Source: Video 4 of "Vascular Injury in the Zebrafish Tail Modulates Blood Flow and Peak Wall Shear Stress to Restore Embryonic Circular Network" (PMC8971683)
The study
The authors cut off about 100 µm of the posterior tail of zebrafish embryos at 3 days post fertilization, then follow vessels and blood flow for 4 days to test how flow forces and Notch signalling relate to vessel regrowth.

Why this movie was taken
To view blood flow together with the arterial network at one stage, labelled 2 dpa (days post amputation). Single panel: grey transmitted light, with flt1:tdTomato in red marking arterial endothelium. Printed labels: SeA (segmental artery), SeV (segmental vein), DA (dorsal aorta), PCV (posterior cardinal vein). The meaning of the white arrows is not given. Treatment is not printed; probably an untreated or DMSO control. The red may be a superimposed image. Frame interval and scale are not given.

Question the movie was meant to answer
Where does blood move in the amputated tail at this stage, and how do its paths relate to the flt1+ vessels?

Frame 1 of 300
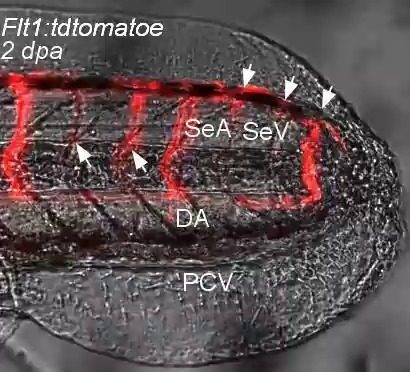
This is the trunk end of a zebrafish tail rebuilding its circulation two days after its tip was cut off. Normally the dorsal aorta (DA), beneath the notochord, carries blood tailward. Some of it climbs through segmental arteries (SeA) between the muscle blocks to a lengthwise vessel along the back, the DLAV, and segmental veins (SeV) return it to the posterior cardinal vein (PCV). At the tail end, aortic blood turns into the vein. Amputation removes that turn, so blood must find other routes. Flow matters because, in other work, endothelial cells sense its shear and adjust Notch signalling, which shapes sprouting and arterial identity.

Here flt1:tdTomato reports strong arterial expression in several segmental vessels and patchily along the DLAV. Near the stump, a thick labelled vessel rises from the last stretch of aorta toward the DLAV. It sits where the next segmental artery would be, so it is probably an existing one, the terminal segmental artery, rather than a new loop. A thin branch reaches past it toward the wound. Other segmental vessels are faint, and label is largely missing near SeV, as expected for veins, since this reporter strongly labels arterial endothelium [PMC6737902]. A rounded fin fold covers the stump, so the wound looks closed. The dark dorsal and ventral bands are probably largely pigment cells, not blood. Whether these vessels are perfused, and in which direction, needs moving blood cells, which one frame cannot show.

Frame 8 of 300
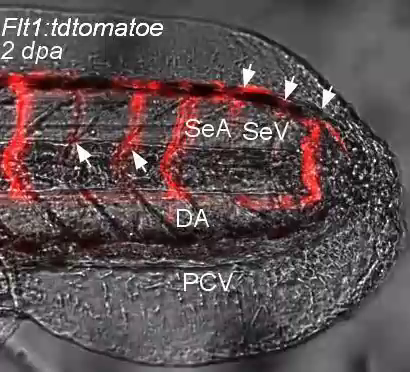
Blood is already circulating through the cut tail. Red cells in the dorsal aorta move tailward, and cells in the posterior cardinal vein move back toward the trunk, so the lost turn at the tail tip has not left the stump stagnant. The aortic cells slow to roughly half their opening speed over these few frames, as they would after the push of a heartbeat.

Part of the return path is visible too. In the faint upright vessel below the SeV label, cells descend toward the posterior cardinal vein, which makes it a segmental vein, in keeping with its lack of flt1 signal. A second vessel, passing between the SeA and SeV labels, also carries cells downward but much more slowly. In single frames these cells are hard to separate from muscle and skin; their steady travel along each lumen is what reveals them.

The flt1+ network holds still, with no segment extending or retracting. In other zebrafish work sprouting takes tens of minutes to hours, so this is a record of flow, not of growth. If the tdTomato image is a superimposed still, its constancy says nothing about vessel behaviour.

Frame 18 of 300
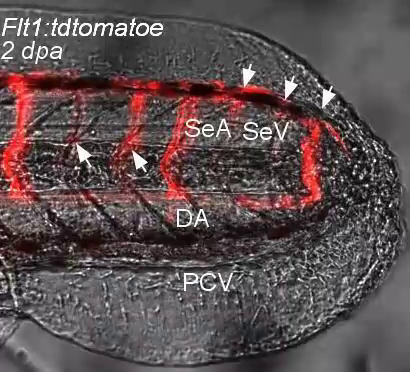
Blood that has climbed a segmental artery now runs tailward in the DLAV. Around frames 8 to 18, cells pass along the DLAV from the top of the segmental artery beside the DA label toward the stump, so this part of the back vessel feeds the amputated end. Cells in the aorta continue tailward and speed up again after about frame 12, as a new heartbeat would make them do. The posterior cardinal vein keeps returning blood toward the trunk.

Below the aorta, under the more trunkward of the two arrowed vessels, a cell descends toward the posterior cardinal vein until about frame 14. That suggests this vessel drains blood rather than supplying it.

The dark dorsal and ventral bands stay fixed while blood moves around them, which fits melanophores; they hide parts of the DLAV where cells would otherwise be followed. The flt1+ segmental arteries and the thin branch toward the wound keep their connections.

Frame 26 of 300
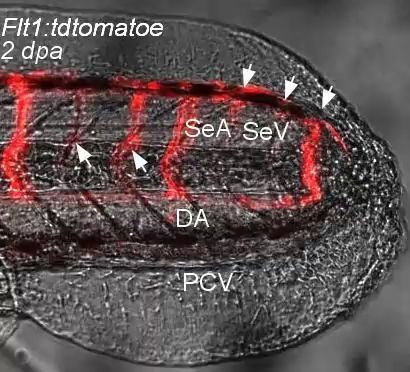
Blood keeps flowing along the same circuit: tailward in the dorsal aorta, upward from it in the segmental artery beside the DA label, downward in the upright segmental vein below the SeV label, and trunkward in the posterior cardinal vein. In the upright vein, separate cells are spaced along the lumen and descend one behind another, as red cells do in a vessel about one cell wide.

Flow is unequal between the two veins nearest the SeV label. Cells in the vessel passing between the SeA and SeV labels creep down at less than half the speed of those in the upright vein, so that vessel probably has a higher resistance or a smaller pressure drop along it. The whole image changes at frame 26, muscle and fin included; this is a compression refresh, not a pulse of blood.

The tdTomato signal marks endothelium with arterial flt1 expression, not an open lumen. In the segmental artery beside the DA label, moving cells now show that label and perfusion coincide. In the thick terminal segmental artery near the stump, the strong label hides any cells.

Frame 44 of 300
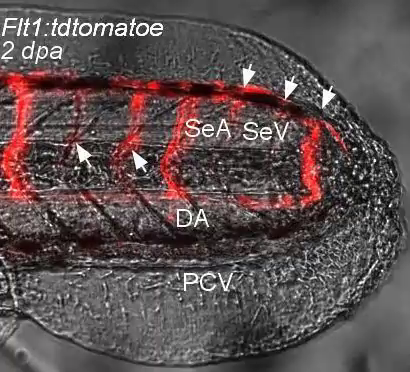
The stumpward of the two arrowed segmental vessels is an artery: a cell climbs its dorsal half between about frames 26 and 34, heading for the DLAV. Its flt1 signal, strong dorsally, fits that direction of flow, although the label fades toward the aorta. Only occasional cells pass, so it carries much less blood than the segmental artery beside the DA label, where several cells rise over the same frames.

Aortic flow is pulsatile. Cells advance in surges about 19 frames apart, with slower drift between, and the posterior cardinal vein keeps the same rhythm more weakly. A heartbeat would give this pattern, and the rhythm is not that of the 25-frame compression refresh.

Beyond the segmental artery beside the DA label, aortic cells travel at roughly half to two thirds of their speed upstream, as expected once that artery has drawn off part of the flow. In the DLAV between the first and second dorsal arrows, cells creep tailward, toward the upright vein below the SeV label. The flt1+ network shows no growth.

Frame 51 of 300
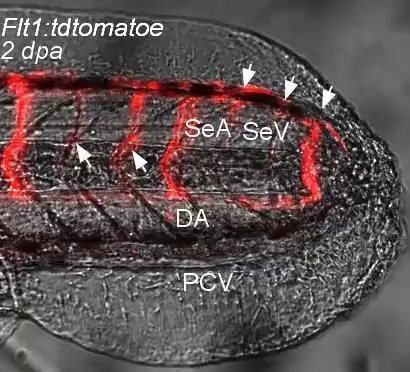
The more trunkward arrowed vessel takes blood down from the DLAV: a cell enters at its top at about frame 47 and is descending by frame 51. It is therefore a segmental vein, and its neighbour under the other arrow, where a cell climbed around frame 30, is an artery. In other zebrafish work, segmental veins form when a venous sprout joins a primary arterial vessel that then loses its link to the aorta [PMC6737902], so a weak flt1 trace in this vein could be endothelium left from its arterial origin.

The flt1 label alone would have misled here. The stumpward arrowed vessel fades toward the aorta, as a vein retaining arterial endothelium dorsally would, yet it carries blood upward. Uneven expression, or a lower half lying deeper or out of focus, could explain the fading.

The upright vein below the SeV label grows busier, with several cells descending close together, while the aorta and posterior cardinal vein flow as before. The whole-image change at frame 51 is the compression refresh and carries no beat of blood.

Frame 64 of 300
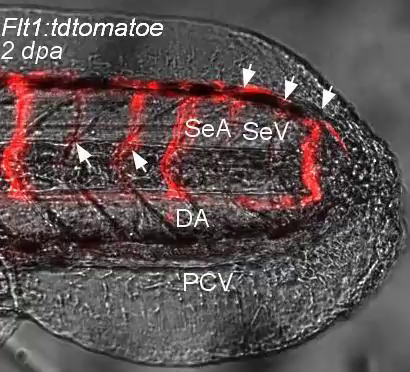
The upright segmental vein below the SeV label drains a train of red cells: several descend close together from its top, cross the level of the aorta and continue toward the posterior cardinal vein. Its top receives blood from the stump side, where cells cross a short bridge from the head of the terminal segmental artery. This is a short return circuit close to the wound that stands in for the lost turn at the tail tip. The terminal artery's own flow is hidden beneath its strong flt1 label here.

The trunkward arrowed vein carries its cell on downward, nearly to the aorta's level by frame 64. In the last stretch of aorta, the shifting pale streaks are cells passing through the lumen; the flt1 signal itself stays constant, so the band's changing fullness comes from transmitted light and not from new expression.

The network shows no growth or new connection. Blood reaching the stump is being redistributed through vessels already open.

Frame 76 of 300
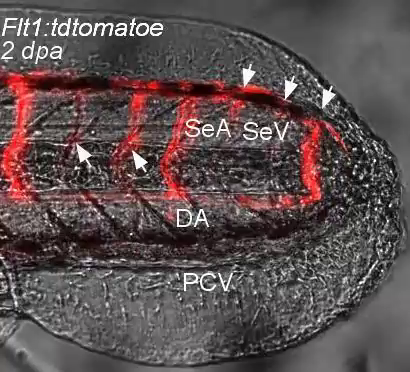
Drainage through the more trunkward arrowed vein now reaches below the aorta: from about frame 67 cells appear at its lower end, cross behind or in front of the aorta without joining it, and move down toward the posterior cardinal vein. One of them is probably the cell that entered from the DLAV near frame 47. Together these passages trace a full venous path from back vessel to main vein, trunkward of the stump.

Aortic cells go on tailward in surges, and the posterior cardinal vein returns blood trunkward. Flow in that vein is slow near the stump and about three times faster toward the trunk, as expected if segmental veins keep adding blood along the way, although a narrower lumen could contribute.

The stable label shows that the last stretch of aorta and the terminal segmental artery are more strongly flt1+ than the aorta trunkward of them. Segmental-artery-like expression extending into the aorta's end, regenerative flt1 activation, or aortic endothelium lying out of focus trunkward could each explain this.

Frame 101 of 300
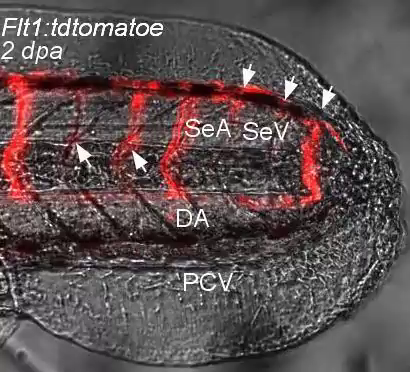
The two arrowed segmental vessels form an artery and vein pair. In the stumpward one, cells bend out of the aorta and climb toward the DLAV twice in this interval, at about frames 76 to 85 and 83 to 98; the trunkward one earlier carried cells down. Blood can therefore loop from aorta to DLAV and back to the posterior cardinal vein within neighbouring segments, well short of the wound. In other work, most segmental veins are flanked by arteries [PMC6294260], and the order here fits that pattern.

In the DLAV, cells between the first and second dorsal arrows creep tailward, toward the upright vein below the SeV label, rather than trunkward toward the arrowed vessels. The dorsal arrows thus lie along a path that brings blood to the stump. Aorta, segmental artery beside the DA label and posterior cardinal vein keep flowing.

The stable label ranks the arrowed pair as expected: the artery is strongly flt1+ dorsally, and the vein is weak along its length.

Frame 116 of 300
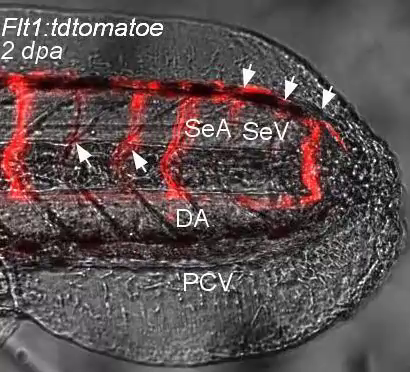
Blood moves briskly in the main trunk vessels while the notochord between aorta and DLAV stays still. The pale streaks in the aorta are cells travelling tailward, and the grain along the posterior cardinal vein is cells travelling trunkward from close to the stump. The vein thus receives blood at its cut end, although the link that delivers those first cells is hidden, probably by pigment; a short direct connection from the aorta's end is possible but not seen.

The segmental vein passing between the SeA and SeV labels lets one cell through faster than before: it enters near the DLAV at about frame 101 and is well below the dorsal muscle by frame 116. This vessel has flt1 signal only in a short dorsal stub and none beneath. In other work, segmental veins under reduced flow keep arterial endothelium in their dorsal parts while their ventral parts become venous [PMC6294260]. This slow vein may be an example, though its flow before the frames shown is unknown.

The flt1+ network is unchanged.

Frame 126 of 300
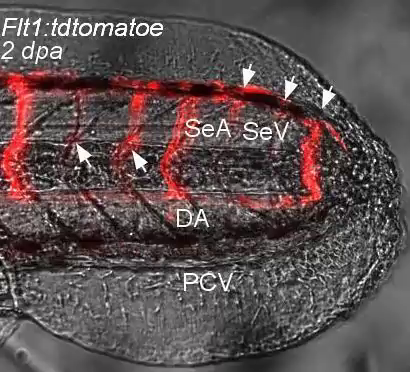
Blood flow continues tailward in the aorta and trunkward in the posterior cardinal vein, right through the frames between compression refreshes. At the trunkward arrowed vein, cells entering from the DLAV descend quickly up to about frame 122. A much slower cell then arrives at its mouth near frame 125. The slow arrival could be a leukocyte or a red cell caught against the wall; its form is not clear enough to tell.

The segmental artery beside the DA label is drawn as two roughly parallel flt1+ strands in its dorsal half. Cells rise there as one stream along the stumpward strand, with no second stream along the other, so the trunkward strand could be a second vessel, perhaps the contralateral one, or unperfused endothelium. A small offset between the fluorescence and the transmitted image could also place the stream at the edge of a single lumen. The flt1+ layout is unchanged.

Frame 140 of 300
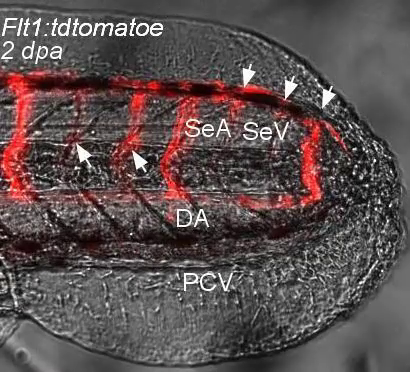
A single slow cell descends the trunkward arrowed vein and can be followed throughout the interval: from the DLAV at about frame 127 it is roughly a third of the way down the vein by frame 140. Other cells in this vein pass several times faster, so this one is probably larger or rubbing on the wall, as a leukocyte would be, although a slowed red cell is possible.

The terminal segmental artery near the stump now shows its own flow. From about frame 130, faint cells rise within it from the end of the aorta toward its head, where others cross to the upright vein below the SeV label. Aorta, terminal artery, bridge and upright vein therefore form a working circuit beside the wound, which would relieve the dead end left by amputation.

The vein passing between the SeA and SeV labels admits a close pair of slow cells. Blood also continues in the posterior cardinal vein, while the ventral pigment alongside stays in place and changes appearance mainly with compression.

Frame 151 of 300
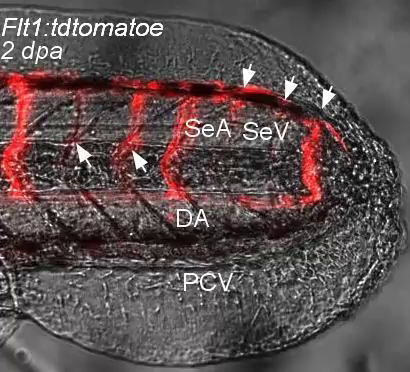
The slow cell in the trunkward arrowed vein reaches about mid-height by frame 151, still moving down. Ahead of it, faster cells have already left the vein's lower end, crossed the aorta's level and gone on toward the posterior cardinal vein, so the slow cell does not plug the vessel; flow persists around or ahead of it.

A similar hold-up occurs in the vein between the SeA and SeV labels, where the pair of slow cells inches down from the DLAV. By contrast, the upright vein below the SeV label keeps passing cells several at a time. Most drainage visible near the stump therefore goes through the upright vein.

Between the middle and stump-most dorsal arrows, flt1 signal is weak or hidden by pigment, and no cell can be followed across that stretch of DLAV. The link that is seen runs just beneath it: cells cross from the head of the terminal artery to the top of the upright vein. The flt1+ network keeps its form.

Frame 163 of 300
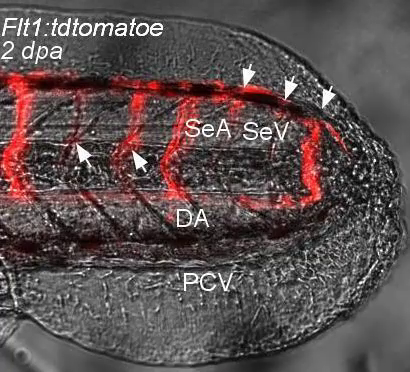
A dense train of red cells runs down the upright segmental vein below the SeV label. The pale streak where it crosses the upper edge of the notochord, around frames 159 to 163, is part of this train: cell after cell passes that point and continues toward the posterior cardinal vein, while the flt1+ walls nearby hold still. Weak label and downward flow agree that this is a vein.

Supply is visible in the same frames. A cell climbs the terminal segmental artery near the stump, and in the stumpward arrowed artery one cell reaches the DLAV by about frame 158 while another peels off the aorta near frame 160. In the neighbouring arrowed vein the slow cell goes on descending.

In the last stretch of aorta, streaks shift because cells are passing. Compression softens them partway through each refresh cycle but does not create their travel. The thin branch toward the wound shows no moving cell and no clear growth.

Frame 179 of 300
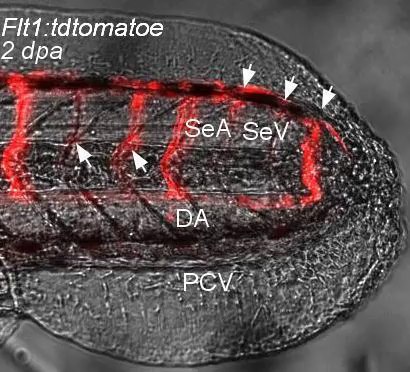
The slow cell in the trunkward arrowed vein reaches the level of the aorta by about frame 170 and pauses there, where the vein passes the aorta on its way to the posterior cardinal vein. It does not slip into the aorta, so the vein and aorta cross without joining. A new, faster cell enters the same vein from above at about frame 175 and descends behind it.

Beside it, the stumpward arrowed artery completes a full passage: the cell that left the aorta near frame 160 climbs to the DLAV by about frame 173. Opposite directions in adjacent vessels in the same frames confirm the artery and vein pair.

In the upright vein below the SeV label, the pale streak at the notochord's upper edge fades by about frame 168 as the densest part of the cell train moves past; cells continue to descend afterward at wider spacing. The flt1+ network shows no growth or new connection.

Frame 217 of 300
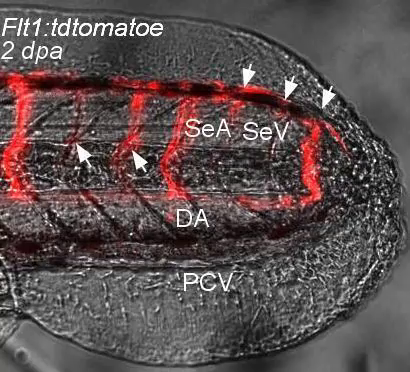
The slow cell in the trunkward arrowed vein frees itself: after pausing at the aorta's level it speeds up from about frame 190, crosses, and moves below the aorta toward the posterior cardinal vein by about frames 200 to 210. It has now traced the vein from the DLAV to below the aorta in roughly 80 frames, about four heartbeats by the aorta's rhythm, whereas other cells take a fraction of that. Its release may follow a change in pressure or in the cell's own shape; the frames cannot tell.

Supply continues: another cell climbs the stumpward arrowed artery at about frames 188 to 198, and cells run tailward in the DLAV from the top of the segmental artery beside the DA label. The pale streak that returns in the upright vein below the SeV label, clear at frame 217, belongs to cells descending from its top at about frames 205 to 225.

The thin branch toward the wound shows no growth or new connection.

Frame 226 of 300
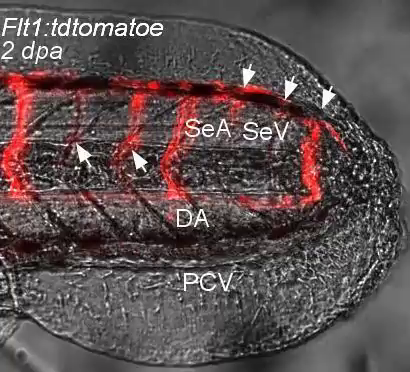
The upright vein below the SeV label passes its latest cells on: those that made the pale streak at the notochord's upper edge move down toward the aorta's level, so the streak weakens by about frame 219. A fixed wall would not shift downward in this way, so these intermittent streaks report red cells draining from the stump toward the posterior cardinal vein.

The other routes stay open. Cells rise in the segmental artery beside the DA label, and another descends the upper part of the trunkward arrowed vein. Aortic cells move tailward, and the posterior cardinal vein carries blood trunkward, throughout the interval.

The whole-image change at frame 226 includes muscle and notochord and is a refresh, not a pulse. The terminal artery's interior is unresolved here beneath its strong label, which is not evidence that its flow has stopped. The thin branch toward the wound shows no growth or new connection.

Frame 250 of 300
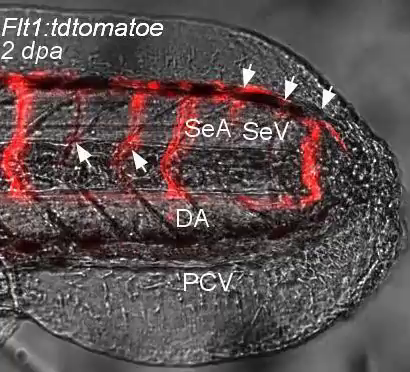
Blood is moving tailward in the dorsal aorta and trunkward in the posterior cardinal vein, and the change is concentrated in these channels because cells travel through them while the notochord stays still. In the last stretch of aorta, between the segmental artery beside the DA label and the terminal segmental artery, cells advance more slowly than upstream, so lengthwise streaks are easy to see there. The steady flt1 signal around them is endothelium; the paler interior is passing cells seen in transmitted light.

In the DLAV between the first and second dorsal arrows, a cell creeps tailward over about frames 230 to 252, again toward the upright vein. That vein itself looks quieter after about frame 230, with few cells made out in its upper half. Supply to it may fluctuate, as sparse red cells entering a narrow vessel would, although compression also hides faint cells in these frames.

The flt1+ network shows no growth or new connection.

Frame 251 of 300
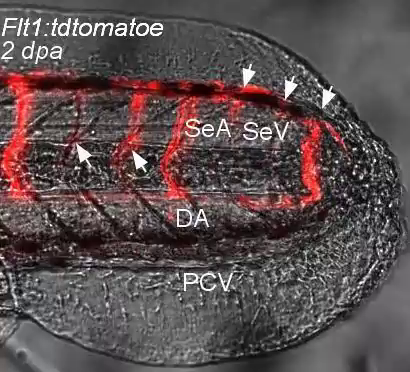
The circulation cannot be read across this single step, because notochord, muscle and fin fold all change along with the vessels, matching the 25-frame compression refresh. No part of the change can be taken as a pulse of blood. Aortic and venous cells were travelling just before it, and nothing here suggests that they stopped.

The last stretch of aorta keeps a pale, patchy interior above a clear flt1+ lower wall, as an open lumen holding red cells would look. The upright vein below the SeV label loses most of its faint trace at this step. Its visibility in a still image therefore depends partly on compression, and only cells seen descending through it count as evidence of flow. The segmental arteries and the thin branch toward the wound keep their connections, with no sign of growth.

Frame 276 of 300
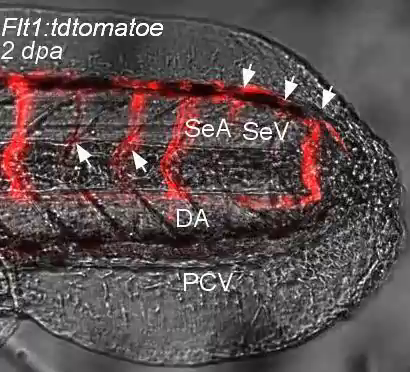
Blood keeps pulsing through the aorta toward the stump. Cells surge and slow about every 19 frames, moving more than twice as fast at the peak as between beats, and the posterior cardinal vein follows with a weaker swing. This is the heartbeat reaching the amputated end, damped on the venous side as expected after passage through narrow vessels. If the heart beats two to three times a second, as in other larvae of this age (about 5 days), one cycle here would last about a third to half a second, but the frame interval is not given.

The even and patchy looks of the last stretch of aorta come from cells at different spacing together with compression; the change is too reversible to be new flt1 expression.

Below the aorta, cells leave the trunkward arrowed vein toward the posterior cardinal vein, at about frames 251 to 260 and again near 270. The upright vein below the SeV label resumes clear drainage from about frame 263. The flt1+ network shows no growth.

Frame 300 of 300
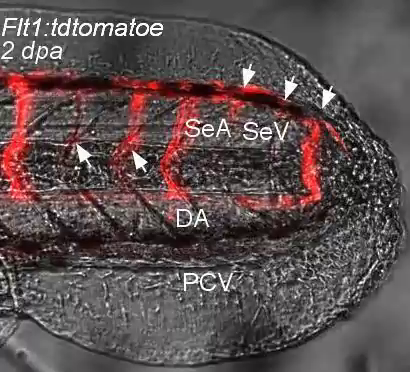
The tail circulation ends the movie fully in motion. A dense train of red cells descends the upright vein below the SeV label from about frame 283, the vein between the SeA and SeV labels carries slower cells down, and a cell climbs the stumpward arrowed artery from about frame 285 to 297. The aorta delivers blood tailward, and the posterior cardinal vein returns it to the trunk. The faint trace that stays at the notochord's upper edge is probably the upright vein's wall, with cells passing along it.

Blood thus has several paths that replace the lost turn at the tip: up the segmental arteries, tailward in the DLAV, across the head of the terminal artery, and down the segmental veins to the posterior cardinal vein. Arteries among these are strongly flt1+ over at least part of their length, and veins are weak or labelled only dorsally.

About 16 heartbeats fit in the movie, so it is too short for regrowth, and the flt1+ network has neither grown nor reconnected. No moving cell was seen in the thin branch beyond the terminal artery.

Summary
In a zebrafish tail, the dorsal aorta carries blood tailward, segmental arteries lift some of it to the DLAV, and segmental veins return it to the posterior cardinal vein. Amputation removes the turn from aorta to vein at the tip, yet two days later blood circulates close to the wound throughout frames 1 to 300. Aortic cells run tailward in surges about 19 frames apart, probably heartbeats, and venous cells run trunkward. Segmental arteries lift cells beside the DA label, under the stumpward arrow (frames 26 to 34, 76 to 98, 150 to 173, 188 to 198 and 285 to 297), and at the stump (frames 130 to 190). Cells descend in the upright vein below SeV, in a slower vein beside it, and in the trunkward arrowed vein, where one slow cell passed from the DLAV to below the aorta in frames 127 to 210. The flt1+ network neither grew nor reconnected, which is uninformative if the label is a superimposed still.

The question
The movie answers this well. Blood climbs flt1+ segmental arteries, moves tailward in the DLAV between the segmental artery beside the DA label and the second dorsal arrow, crosses from the head of the terminal artery, and descends weakly labelled or unlabelled veins to the posterior cardinal vein. Arterial label mostly predicts upward flow. Single frames hide this, and a compression refresh every 25 frames adds whole-image changes that are not blood. Flow in the terminal artery is seen faintly, mainly at frames 130 to 190. What feeds the cut end of the posterior cardinal vein is hidden, and no moving cell was seen in the thin branch. In the same paper's 0 dpa movie, by contrast, the aortic column shuttles back and forth and no flow can be seen in the posterior cardinal vein, so through-flow is probably regained within two days, although these may be different fish.

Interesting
The slow vein between the SeA and SeV labels is flt1+ only in a dorsal stub (all frames), while cells creep down it at less than half the upright vein's speed. In other work, reduced flow leaves arterial endothelium in the dorsal part of segmental veins [PMC6294260]. Low flow may preserve the stub here; I am confident in the flow, not the cause. Following one fish from before amputation, with a venous reporter, would test this.

The stumpward arrowed vessel fades in flt1 toward the aorta yet carries blood upward. It could have uneven expression, or a lower half out of focus. The direction is clear, the reason for the gradient is not. Confocal stacks with tracked red cells would decide.

The thin flt1+ branch beyond the terminal artery shows no flow or growth here. In the same paper's 4 dpa movie, a longer branch in this place is labelled Loop and reaches a tip where cells move toward the posterior cardinal vein. It is probably a precursor of that loop, although a remnant of a cut vessel is not excluded. Hours-long imaging of one fish, with Notch or flow inhibited, would show what controls it.

